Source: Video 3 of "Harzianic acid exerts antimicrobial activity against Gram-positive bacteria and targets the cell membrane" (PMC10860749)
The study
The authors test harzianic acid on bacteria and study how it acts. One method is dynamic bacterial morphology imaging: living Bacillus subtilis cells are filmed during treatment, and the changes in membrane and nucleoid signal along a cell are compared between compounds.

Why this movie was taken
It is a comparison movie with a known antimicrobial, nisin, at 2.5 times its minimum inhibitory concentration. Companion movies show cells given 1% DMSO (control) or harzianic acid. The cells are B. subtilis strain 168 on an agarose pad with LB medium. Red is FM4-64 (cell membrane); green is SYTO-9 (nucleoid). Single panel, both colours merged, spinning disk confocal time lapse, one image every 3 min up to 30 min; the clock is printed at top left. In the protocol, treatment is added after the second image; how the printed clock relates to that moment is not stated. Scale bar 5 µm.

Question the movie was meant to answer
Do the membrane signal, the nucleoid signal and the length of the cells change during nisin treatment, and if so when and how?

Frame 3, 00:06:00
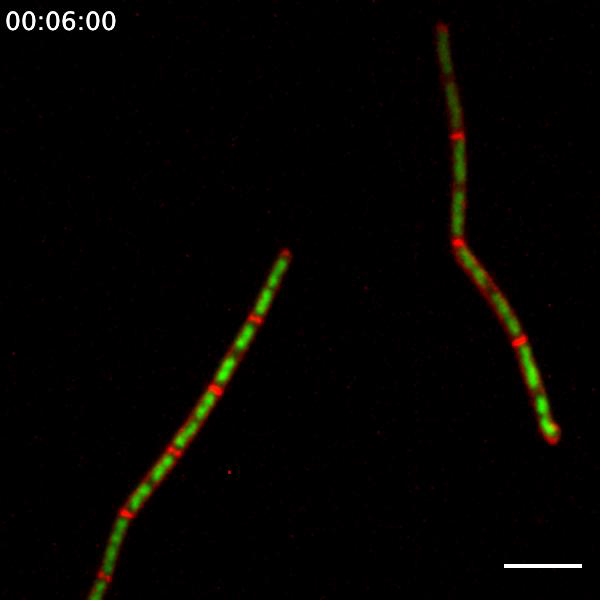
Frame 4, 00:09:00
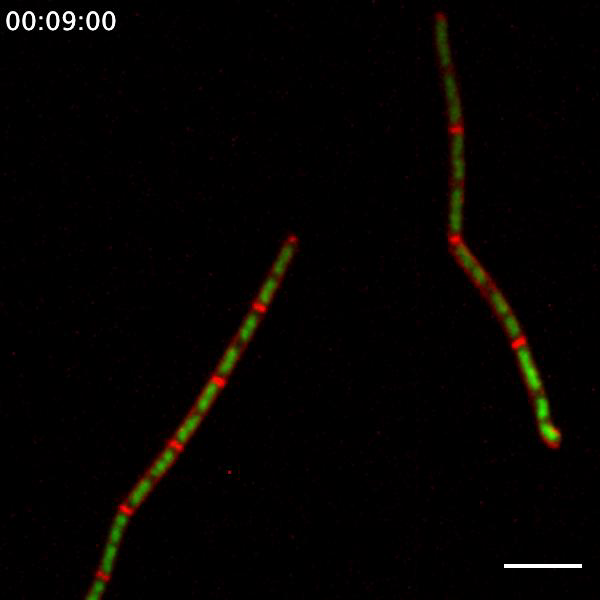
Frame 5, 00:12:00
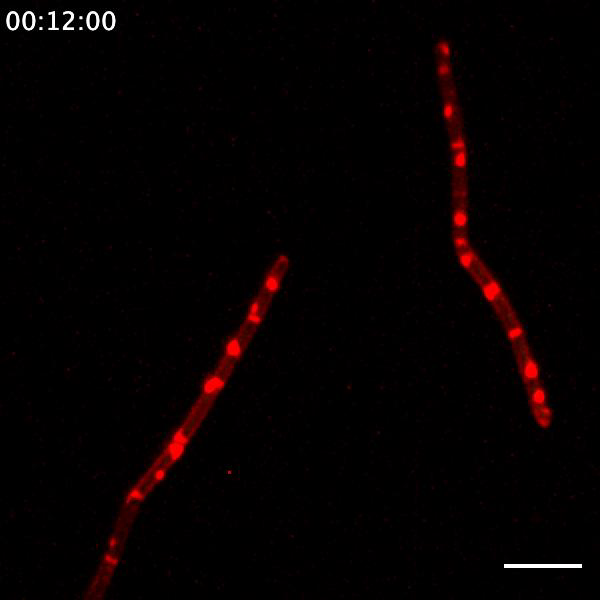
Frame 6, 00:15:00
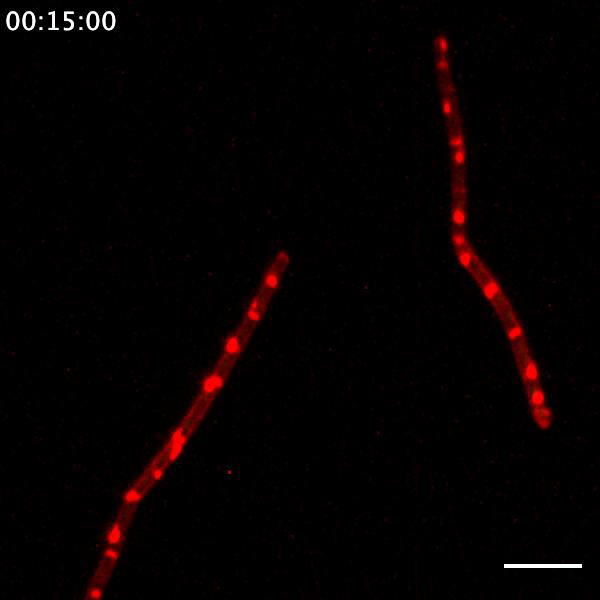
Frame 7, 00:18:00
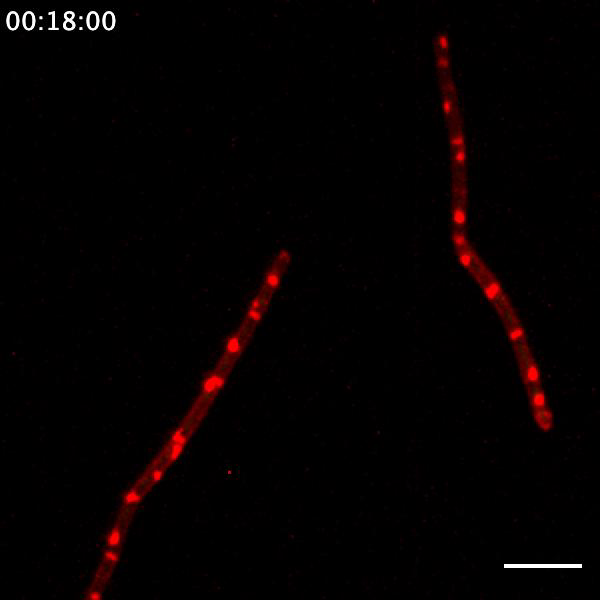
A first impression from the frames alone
One cell loses its SYTO-9 signal in one interval and shortens only in the next. Seen: at 09:00 this cell still has stained nucleoids. At 12:00 the stain is almost gone, yet it is still about 4.5 µm long and has only small FM4-64 spots. By 15:00 it is about 11% shorter with a large focus. Inference: the process that dims SYTO-9, perhaps loss of membrane potential or an ionic change, can precede loss of turgor, and the large focus belongs to the turgor step. Neighbours probably pass through both steps within one 3 min interval. The notes report the same order in the harzianic acid film, which hints at a shared sequence rather than a nisin-specific one. Only one cell shows it here.

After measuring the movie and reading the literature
DNA dye fades before one cell shrinks
In one of nine nisin-treated Bacillus compartments the DNA dye was gone by one image while most of the shortening and a large membrane-dye spot came in the next; the same order is clearer under harzianic acid, where the source paper's own heat map already plots it.

What cannot be tested here comes first. No voltage, ion or turgor signal was imaged, and frames are 3 min apart, so the cause of either step and the true lag are unknown.

Nisin opens pores in the Bacillus membrane. Between 09:00 and 12:00 eight of nine measured compartments lose SYTO-9, shorten by 7-16% and gain FM4-64 spots, so their order is unresolved. One compartment, below the bend of the left chain, lags. Its green signal falls from 98 to 1 by 12:00, as in its neighbours, yet its length is 70.0, 70.6 and 62.3 px at 09:00, 12:00 and 15:00. Its membrane brightening and large focus also come in the second interval, and the drop survives other septum definitions. Against this, straight-line distance allows 3% shortening by 12:00, elongation had stopped, a small spot was already present, and the cell is slightly dim and wide in that frame. So most of the shrinkage follows dye loss; that none precedes it is not shown.

The harzianic acid film supports the order in five of nine segments, which are dark at 06:00 without shortening and shorten later, one of them only at 12:00. Three more are partly dimmed without shortening. One shortens 5% while going dark, which counts against a universal rule. In DMSO none of three cells or chains loses dye or shortens. Large foci mostly appear with shrinkage, but two harzianic acid segments shorten before their interior foci are clear, possibly hidden by saturation, and one shows a small focus earlier. The link is therefore a tendency.

Depolarisation is a plausible but untested cause of the dimming. Nisin and higher harzianic acid doses depolarise cells in bulk. The group's 2022 paper found that CCCP removes SYTO-9 signal while DAPI and membrane pattern stay normal, but it says that potential, pH, ions or osmolarity could each be responsible. A rival in which both processes start together and shrinkage is slower remains possible for the nisin cell.

Most of this is already in print. The source paper's Fig. 1D plots this sequence for harzianic acid: dye gone at 6 min, full length through 9 min, shorter with foci at 12 min. Its text merges the steps, and its nisin example is a synchronous cell. The 2022 paper reports early dye loss, nisin shortening and later blobs; its single-cell traces could not be viewed. What is left as new is one nisin compartment caught between the two steps, a lead for faster imaging rather than a finding.

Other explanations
1. Both processes start together and shrinkage is slower; 12:00 caught the target at its start. Not excluded for nisin (chord -3%, growth stopped; HA V shortens while dimming). HA B, full length two frames after dye loss, argues against it as a general account. About 18%.
2. Landmark artefact: the focus shifts the apparent septum. The distance from the neighbour's internal focus to the lower septum also falls (101 to 95 px), and the shorter length holds through the later frames measurable there. About 5%.
3. Focus or tilt: a 12% foreshortening needs about 28 degrees of lasting tilt. Unlikely for length, but dimness could hide a faint focus at 12:00. About 5%.
4. Late drug arrival at this cell: explains why it lags, but not why its SYTO-9 is lost on time.
5. Bleaching or display scaling as cause of dimming: rejected; the drop is abrupt and DMSO green rises overall (36 to a peak of 64, 58 at the end in one cell), although DMSO FM4-64 falls.
6. Displacement or quenching of SYTO-9 by FM4-64 entering cells: not tested.

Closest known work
PMC9249789 (Ouyang et al. 2022, same group and method; opened). Same: abrupt SYTO-9 loss as first effect of membrane-active drugs; CCCP dims SYTO-9 with normal membrane and DAPI retained; nisin shortens cells (possible turgor loss) and gives big blobs after loss of nucleoid intensity. It already contains the protonophore comparison the first reader proposed. Differs: it describes growth arrest and dye loss as simultaneous, leaves the cause of SYTO-9 loss open, and in the passages read singles out no nisin cell that is dark but not yet shortened. Its Fig. 4 single-cell traces could not be viewed and may show such cells.
PMC10860749 (source; opened): plots the order for HA.
PMC7283504 (nisin, S. aureus; abstract only): depolarisation and membrane damage, no length sequence there.
PMC7494787 (SYTO 9 by species; title and opening only).
Left as new: one nisin compartment in the intermediate state.

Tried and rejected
Repeated frames. Bleaching as cause. Septum mislocalisation. A second lagging nisin cell: exits the field, length untestable. Partial green fading at 09:00 in elongating cells as extra support: ranges from about 0 to -44% between cells, possibly focus, not used. Thresholded whole-chain lengths in frames 7-11: segmentation loses dim ends. HA chain ends clipped by the drawn line in a check: remeasured with septa and more segments in a check, which added V as a case against. Single-compartment lengths in HA chain A after 09:00: septa and foci cannot be told apart, so three compartments were pooled. Searches for SYTO-9 and voltage, and for single-cell shrinkage sequences, gave no closer paper. Fast imaging with voltage dye and PI cannot be run here.

